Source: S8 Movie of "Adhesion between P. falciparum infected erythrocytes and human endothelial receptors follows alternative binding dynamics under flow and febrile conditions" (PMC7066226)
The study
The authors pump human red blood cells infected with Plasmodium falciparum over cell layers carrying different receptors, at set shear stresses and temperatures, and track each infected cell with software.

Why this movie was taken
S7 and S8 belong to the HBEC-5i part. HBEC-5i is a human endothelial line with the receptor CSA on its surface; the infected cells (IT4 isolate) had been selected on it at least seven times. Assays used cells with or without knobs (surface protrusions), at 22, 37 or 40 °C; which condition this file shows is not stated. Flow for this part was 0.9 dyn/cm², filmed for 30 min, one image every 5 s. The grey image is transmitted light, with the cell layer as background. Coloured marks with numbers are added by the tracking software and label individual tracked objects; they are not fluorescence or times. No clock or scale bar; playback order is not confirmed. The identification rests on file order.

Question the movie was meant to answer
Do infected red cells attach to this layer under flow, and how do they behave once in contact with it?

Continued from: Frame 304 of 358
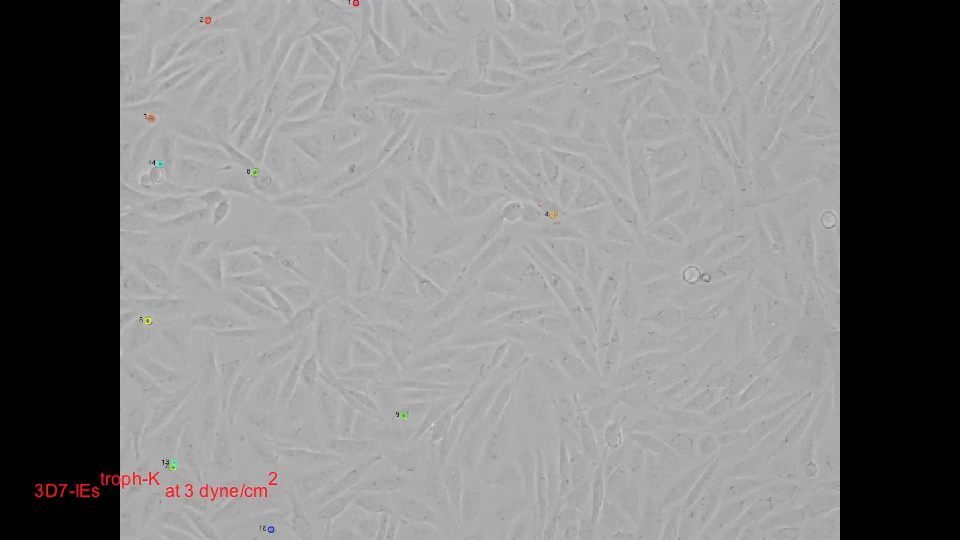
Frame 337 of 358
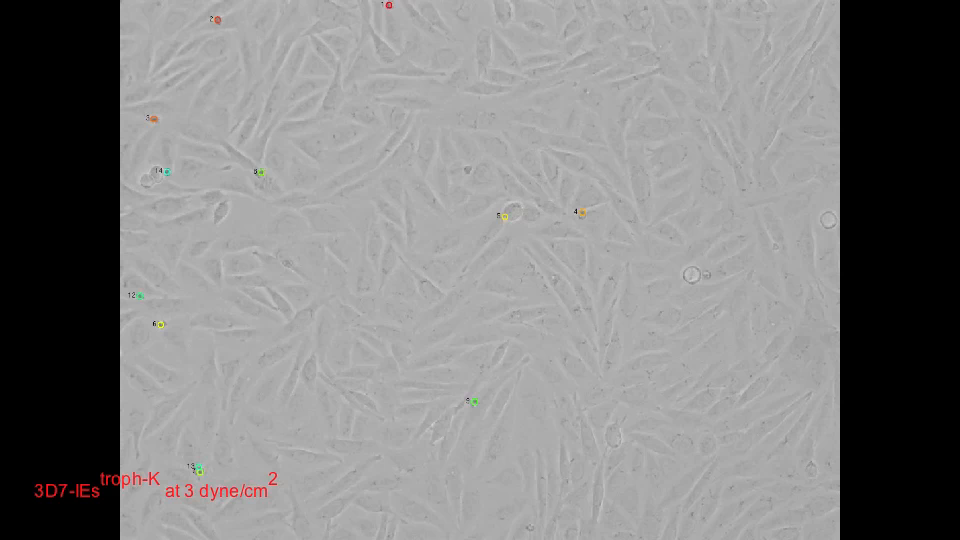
The putative infected cells keep rolling or flipping, and none tracked through the interval stops for good, so bonds still turn over faster than they accumulate. One cell near the upstream edge is held at first, slips almost a diameter in one step, then nearly stops again, as if a cluster of bonds gave way and new ones formed. Meanwhile another advances about eight diameters in uneven steps, so adhesion still seems local to each cell.

An untracked dark body starts almost as slowly but covers roughly thirteen diameters while its outline changes. It is probably tumbling with few bonds at a time, though still retarded by the layer. A new tracked cell enters upstream.

The cell behind the third rounded cell moves on in steps. The cell that slid around the clustered rounded cells now sits on their downstream face and shifts less than a diameter, held by bonds, shelter or both. The body last seen at the isolated rounded cell has gone, but after several images with none there a new one arrives and stays in contact through the rest of the interval. A mark fixed on the third cell's upstream rim may be misdetection. The lower paired marks advance three to four diameters together, fitting one cell detected twice or two joined cells.

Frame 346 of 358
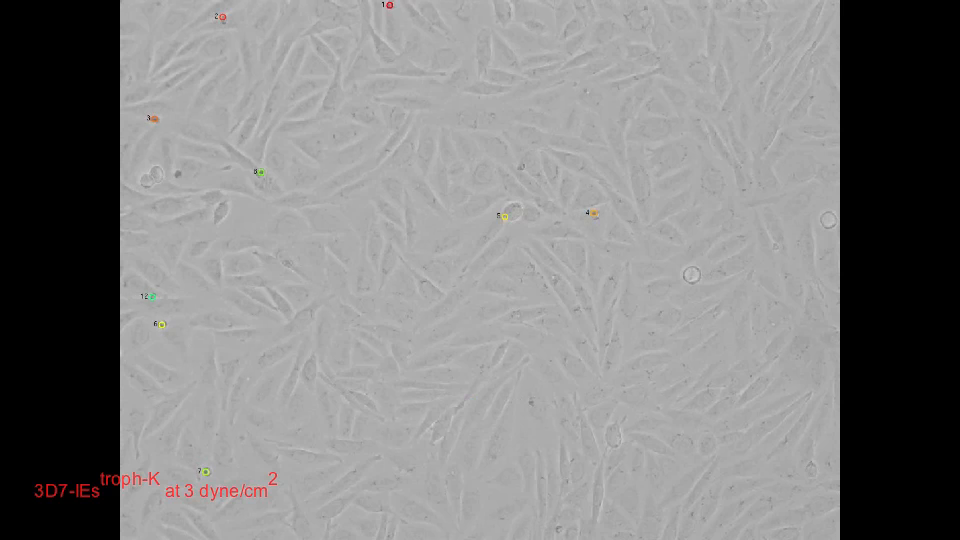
Flipping now shows most clearly in a mid-field infected cell, if that is what it is. Its tracking mark vanishes but the cell does not: it advances about four diameters, almost stops while turning narrow and dark like a disc on edge, then moves one or two more and looks compact again. Probably its rear bonds fail, drag pivots it over the remaining contacts, and fresh membrane binds. The dark body upstream also covers about six diameters, going farther at each step as its outline changes.

The small body at the isolated rounded cell edges off by about a diameter and is gone in the next view, so that contact was temporary. The cell that had slid around the clustered rounded cells loses its mark as it steps about a diameter clear of them, then holds, so release from their lee need not mean loss to the stream.

Several tracked cells scarcely move, but these steps cover only three new images, too few to call arrest. One of the paired marks disappears while the other stays, favouring double detection.

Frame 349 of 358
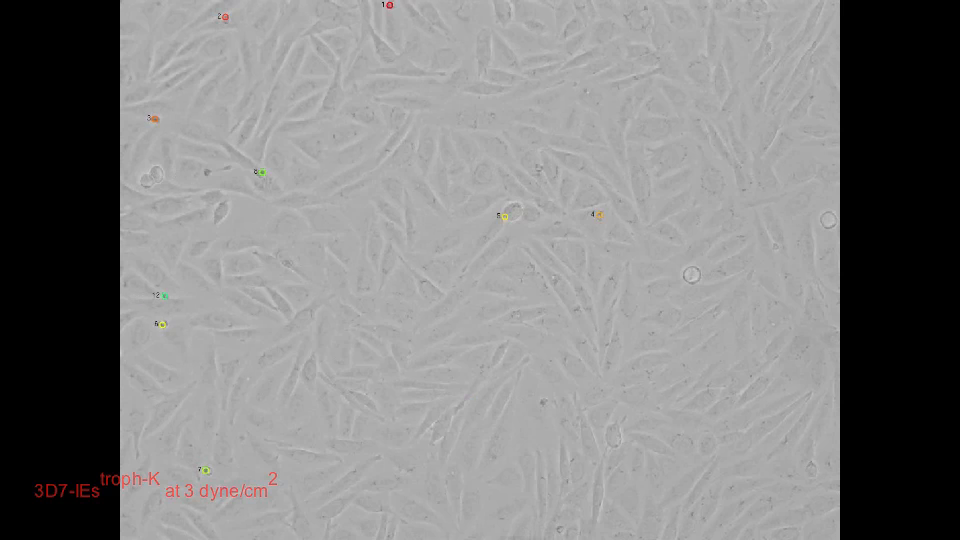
The putative infected cells all still move downstream or hold, but by very unequal amounts in what is one new recorded image. The cell that stepped clear of the clustered rounded cells and paused now moves about three of its own diameters, so the bonds or shelter holding it there were short-lived. If images are 5 s apart, that is still far slower than free flow, so it was probably slowed by the layer or briefly released and recaptured; a single step cannot separate these.

The newest upstream cell and the mid-field cell that flipped earlier each advance one to two diameters. Another untracked body advances about two and becomes more irregular, as a tumbling cell or loosening clump might. The cell behind the third rounded cell moves about a diameter or less.

Other tracked cells barely shift, so their bonds probably nearly balance drag. The mark on the third rounded cell's rim stays fixed, still favouring misdetection.

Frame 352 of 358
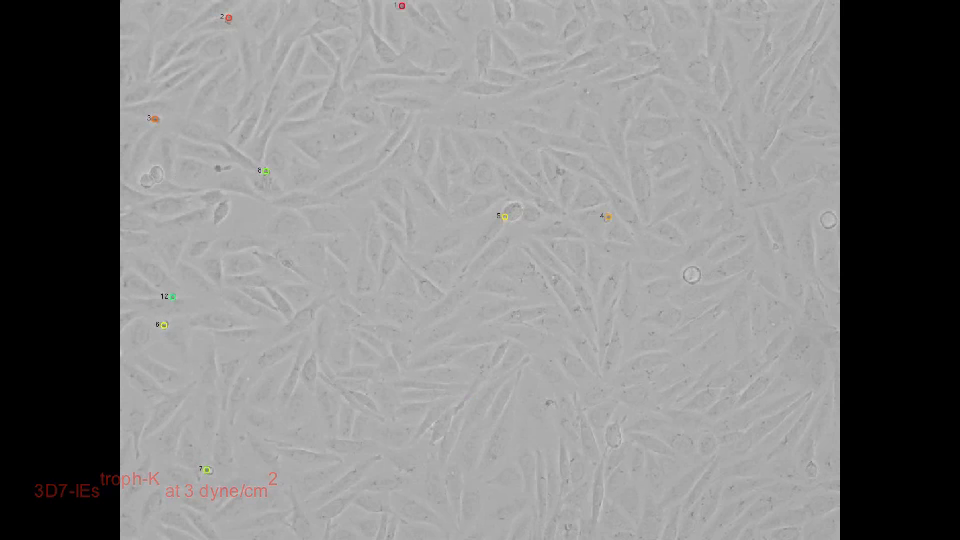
The putative infected cells continue their stop-and-go movement downstream, and speed now changes within single cells. The dark cell that had broken away from the clustered rounded cells slows from about three diameters in its last step to little more than one, which suggests that the layer took hold of it again through new bonds, though a ridge could also brake it. The irregular body farther downstream keeps its pace, again about two diameters, but becomes more compact. That favours a tumbling cell turning back to another face over a loosening clump, unless pieces have detached unseen.

The cell behind the third rounded cell advances about a diameter, as does the newest upstream cell. Several others shift half a diameter or less, and one near the upstream edge does not move, so bonds probably carry nearly all the drag there. This is again one new image, too little to call arrest.

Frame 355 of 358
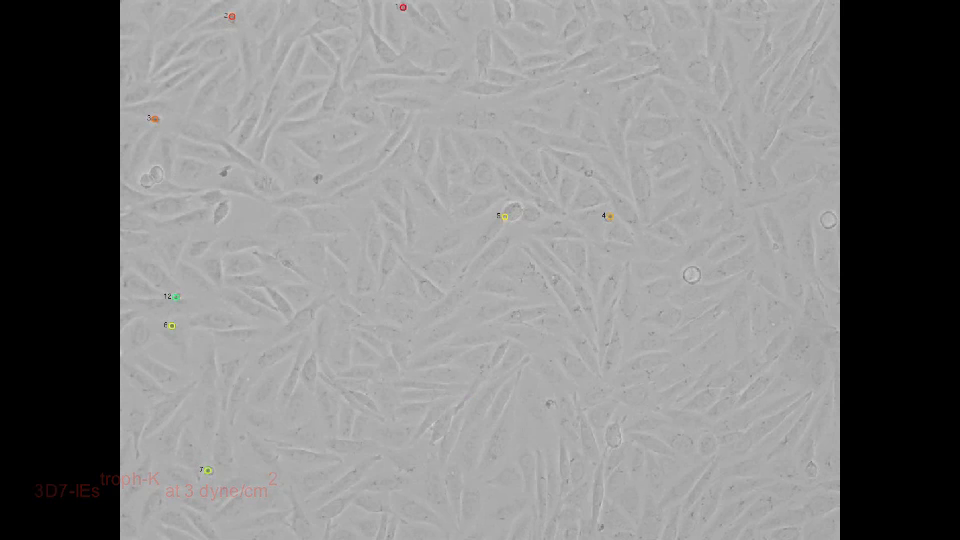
The putative infected cells still differ in grip, and one probably breaks loose in a burst. The tracked cell downstream of the clustered rounded cells loses its mark, and a dark, irregular body appears about six diameters farther along its path. If this is the same cell, a set of bonds probably failed together. Its average speed would still be far below free flow with images 5 s apart, so it was probably retarded or recaptured; a second cell arriving as the first left is possible.

The dark body nearer the cluster slows again, to less than a diameter, while its elongated outline turns, as in tumbling with contacts still holding. The mid-field untracked body moves about three diameters. The cell behind the third rounded cell slows to a fraction of a diameter, whereas one at the upstream edge advances about one.

Others scarcely move. All this is again one new image, so slowing is not yet arrest.

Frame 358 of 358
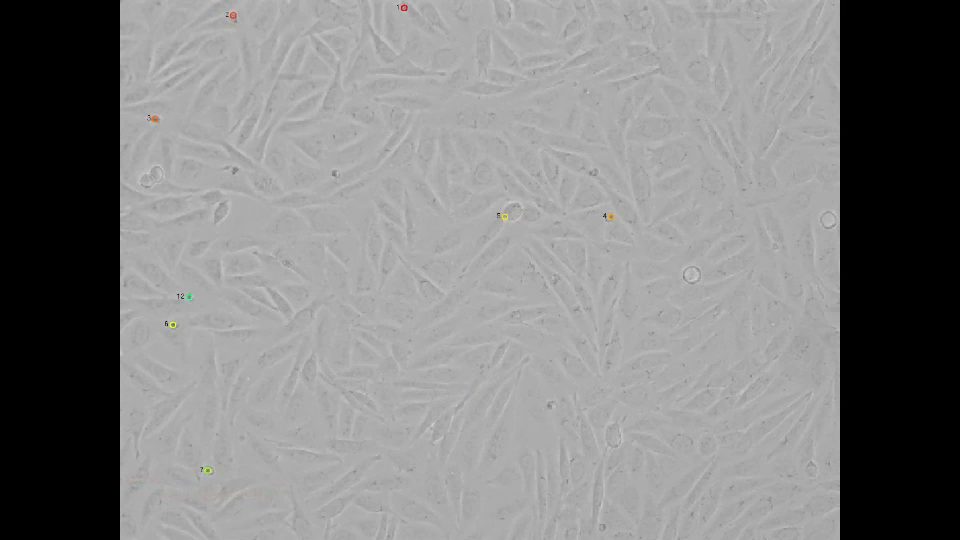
The putative infected cells end as they have behaved throughout: moving in steps, each at its own pace, with bonds probably forming and breaking faster than they accumulate. The newest upstream cell makes one of the longest moves, about one and a half diameters. The irregular body that had probably broken loose advances about two more and looks rounder. Its shorter step favours recapture over full escape, and its changing outline fits tumbling. Nearer the clustered rounded cells, the dark body moves a little more than a diameter and the untracked mid-field body less than one. The cell beyond the third rounded cell and several others scarcely shift, but this is again one new image, so arrest cannot be called.

Over the whole movie, cells do engage this layer under flow, mostly by slow rolling or flipping; I saw no convincing permanent arrest. Rolling on CD36, but stationary binding to ICAM-1, CD9, P-selectin and CSA, is reported for transgenic CHO cells (PMC9785914), so a CD36 layer is the likeliest guess. The caption makes these knobless cells, so knobs are not needed for this motion, but what knobs would add cannot be read from one condition.

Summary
Parasitised red cells carry adhesins that form short-lived bonds with a cell layer, while drag breaks those bonds. The balance decides whether a cell rolls, flips, stops or is swept off. No clock is visible, so times are frame numbers; each recorded image is shown three times, giving about 120 images.

The layer was nearly bare at frame 1, where the only mark lay on a rounded layer cell's rim. A small body beside another rounded cell then jumped, crept away in steps and probably flipped (frames 4–49). From frame 97, several putative infected cells crossed at unequal speeds with bursts and stalls. By frame 358 eight objects were marked, one of them fixed on a rounded cell's rim and probably misdetected. The layer barely changed, and I saw no convincing permanent arrest.

Playback is probably forward. The low mark numbers in the last image show only that tracking was numbered from the end; other movies of the study show the same. The study's 2 dyne/cm² movie of the same kind of cells opens on this very field, with the same cells slightly farther along, so the two run on from each other and the number of cells keeps rising. In the IT4 CSA+K movie cells accumulate as played and creep the same way. If both joined movies were reversed, shear would instead have been raised and cells lost. The stop-and-go motion holds either way.

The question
The movie answers partly. Putative infected cells do engage the layer under flow: they move far more slowly than free cells should, if images are 5 s apart, mostly by uneven rolling or flipping (frames 97–358, clearest at 145, 235 and 346). Some scarcely move for long stretches: object 3 advances two to three diameters from frame 190 to 358.

It cannot answer for HBEC-5i and CSA. The caption (frame 23) reads 3D7-IEs, "troph-K", 3 dyne/cm²: knobless trophozoites. Two other movies carry the IT4, CSA, 0.9 dyne/cm² captions. The layer is not named; rolling at 3 dyne/cm² best fits CHO cells with CD36, since stationary binding is reported for ICAM-1, CD9, P-selectin and CSA (PMC9785914). With no receptor-free layer or uninfected control here, specific adhesion is inferred.

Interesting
1. Cells under the same flow move at very different speeds, from about 0.04 to 1.1 diameters per recorded image on average, and single cells alternate bursts and stalls (frames 145–265). Patchy receptor or uneven adhesin display could explain this. I am confident of the variation, less of its cause. Test: image labelled receptor beneath each track, see whether different cells stall at the same places, and measure adhesin per cell.

2. Some bodies turn narrow and dark while nearly stopped, then become compact as they advance (frames 17–23, 344–347). This fits disc-shaped trophozoites flipping end over end, as described elsewhere (PMC6269544). Moderately sure, since resolution is low. Test: high-magnification, fast imaging with membrane and parasite labels, comparing trophozoites with schizonts and knobbed with knobless cells.

3. Small bodies repeatedly appear on the downstream side of rounded layer cells (frames 1, 236, 278, 305, 323–338) and later move off. One tracked cell slid around the cluster and stayed in its lee for about ten images before stepping clear (frames 305–341). Disturbed flow there could aid contact, or these cells could be mere obstacles. Low confidence. Test: inert beads, receptor-blocked layers and flow mapping around rounded cells.

